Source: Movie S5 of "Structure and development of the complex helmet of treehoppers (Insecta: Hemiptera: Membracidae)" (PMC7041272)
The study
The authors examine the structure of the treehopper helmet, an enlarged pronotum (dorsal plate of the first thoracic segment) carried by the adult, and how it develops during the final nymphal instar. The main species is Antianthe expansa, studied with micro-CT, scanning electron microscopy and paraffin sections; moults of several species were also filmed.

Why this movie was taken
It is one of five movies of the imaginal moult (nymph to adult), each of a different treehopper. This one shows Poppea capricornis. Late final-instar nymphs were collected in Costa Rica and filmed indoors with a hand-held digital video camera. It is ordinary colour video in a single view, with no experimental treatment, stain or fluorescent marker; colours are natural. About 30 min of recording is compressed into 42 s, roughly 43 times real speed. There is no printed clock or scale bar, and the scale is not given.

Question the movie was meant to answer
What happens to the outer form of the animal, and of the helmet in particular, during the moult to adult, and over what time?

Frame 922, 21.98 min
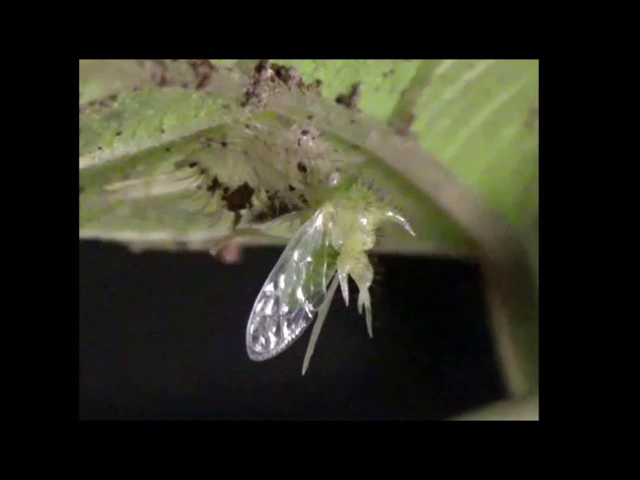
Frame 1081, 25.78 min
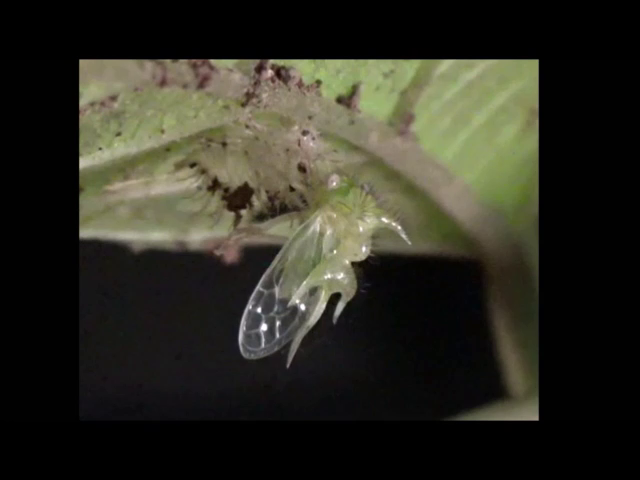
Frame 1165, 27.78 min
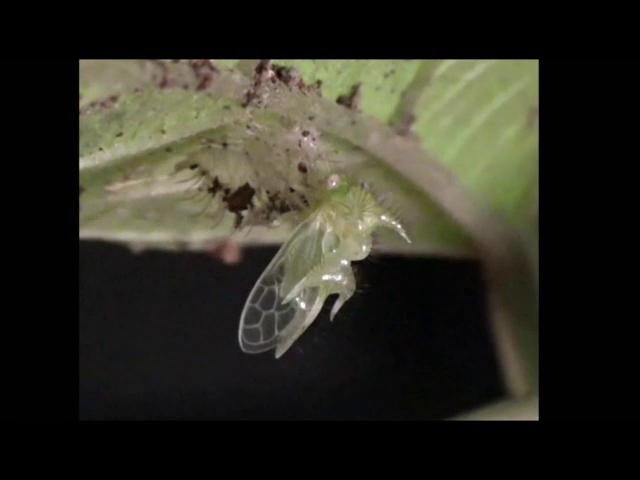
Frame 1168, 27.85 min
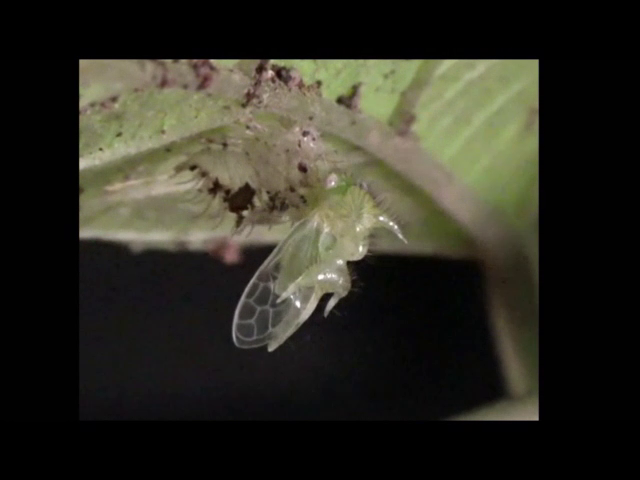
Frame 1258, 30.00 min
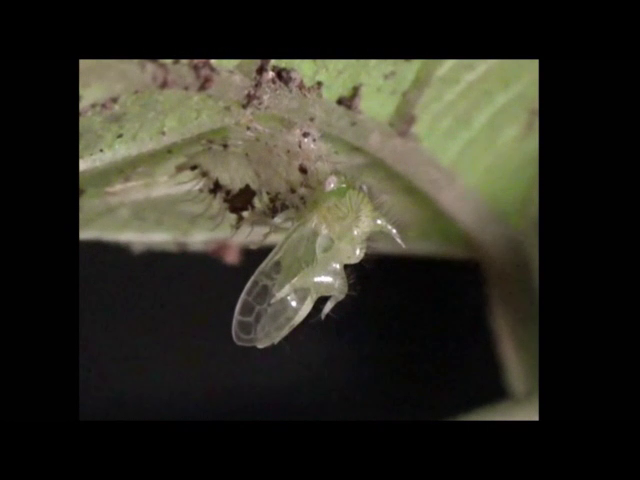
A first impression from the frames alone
The posterior process untwists and swings down onto the wings as a late, separate step. Frames: until about 22.9 min the prongs are bunched on one side of the long spine. Between 22.9 and 24.8 min a short prong appears to cross the spine, and the bunch opens into a symmetric-looking trident. The process then swings toward the abdomen while head, far horn and near wing stay nearly in place. No spine measurably lengthens. Inference: the late step is mainly removal of a twist and bend at a soft waist by internal pressure, rather than elongation of the spines. If so, the process may have been packed with a rotation inside the nymphal pronotum, possibly to a consistent side. The background describes expansion of folds but no torsion. The single view means the roll is inferred from prong crossing.

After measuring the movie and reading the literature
Treehopper's rear trident opens late; twist unproven
In the one animal filmed, late in the moult the three-pronged rear process of the helmet swells at its base, its prongs spread apart in the picture and it swings down onto the wings; whether it also untwists cannot be settled from a single view, and an even spreading of both sides is the simpler reading.

The first reader saw the treehopper's posterior helmet process open and drop late in the moult, and read it as the release of a twist. The events are real in the one animal filmed. The twist is neither shown nor excluded: the test that would decide it needs a second view or scans of late nymphs, and my rotation fit did not rule it out.

Enlarged frames show a near short prong, a long middle spine and a far short prong. From 20.4 to 22.4 min the far prong's tip lies just on the abdomen side of the spine. It passes behind at about 23 min and stands on the other side by 24 min, ending 28 px away. The two side tips move from 10 to 50 px apart and the spine swings 39 degrees in the image. The horn and eye move only 4-7 px and the leaf not at all. The spines scarcely lengthen in projection, while the base turns from a knob into a broad shiny bar.

I tested two accounts. If both halves open as mirror images on a still thorax, the line between the side tips must keep its direction. It does, in 12 of 12 frames within picking error, while lengthening nearly fivefold; this rules out simple rigid pitching. But a suitably placed roll can also keep direction. A stiff, non-flat trident turning about 80 degrees fits the same picks acceptably if they are good to 2 px, and fails only if they are good to 1.5 px. Adding early frames breaks the single-shape fit at 2 px, which shows reshaping but not the absence of roll. The early view is also less helpful than I first thought: the near prong is clearly ventral, but the far tip sits on the spine's chord in 5 of 5 frames. I favour symmetric splay with a downward swing at about 65%, mainly because the base visibly spreads and no special packing is needed.

The posterior process also moves or straightens late in 4 of 4 other species filmed, one animal each. This follows wing lengthening in 3; in Bocydium the two overlap. None has a trident, so none tests the twist.

The paper pictures the late lowering in Antianthe (Fig 4) and credits furrows opened by fluid pressure, but in the parts read does not describe Poppea's sequence. In the nearest independent paper opened, beetle-horn branching and change of angle come from unfolding of particular regions, including unequal furrows at the base. What remains new is a description of order and geometry in one Poppea; pressure, hinge and twist are untested.

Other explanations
1. Real roll or release of a twist at the waist, with or without splay: about 28%. For: prong crossing; the rigid non-flat fit is acceptable at 2 px (p = 0.23; spine 15 deg out of plane; 80 deg turn). Against: rejected at 1.5 px (p = 0.001); base visibly reshapes; a single animal gives no handedness. A perfectly FLAT trident is excluded by geometry if the early same-side offsets (+1 to +3 px, 4 of 4 frames at 20.4-22.4 min, plus the visible fork) are accepted.
2. Rigid pitch only, about a fixed left-right axis: about 3%. It keeps the tip-to-tip vector constant; that vector grew 4.7-fold.
3. Tilt of the thorax or camera: about 3%. Leaf 0 px, horn 7 px, spine tip about 60 px.
4. Passive movement from gravity or wing contact as main cause: about 1%, not tested separately.
5. Splice artefact: negligible.

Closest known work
PMC7041272 (source, opened): same movie, general account of unfolding under fluid pressure; no Poppea kinematics.
Nearest independent paper opened: PMC7806817 (passages): in the rhinoceros beetle horn, branching, elongation and angular change come from unfolding of different regions, and more ventral than dorsal furrows in the base turn the horn dorsally. Same: branching and change of angle through base unfolding. Differs: beetle pupal horn, computation and sections.
PMC3260216 (passages): the two layers of the posterior pronotum are separate in freshly emerged adults; no moult kinematics.
PMC9174728 (passages): pronotum folded under fifth-instar cuticle, expands at ecdysis; no kinematics.
PMC5655322 (abstract opening only): furrows code beetle horn shape.
Left as new: only the order and geometry of trident opening in one Poppea. Six searches found no report of it; older and closed literature was not reachable.

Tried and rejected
- Early 'both prongs ventral' view as evidence against roll: withdrawn, because the far prong's tip lies on the spine's chord in 5 of 5 frames.
- Rigid-body fit as a way to exclude roll: failed to do so at 2 px error.
- Constant tip-line direction: kept as consistent, not decisive. It also differs between pose periods (6 deg at 12-13.6 min, about 24 deg later), but the animal changed pose in between.
- Bulb width and prong-base separation: not used; far base hidden and near edge masked by the wing.
- Eye tracking after 28 min: match 0.72-0.74, ignored. Repeat blind picking was not done.

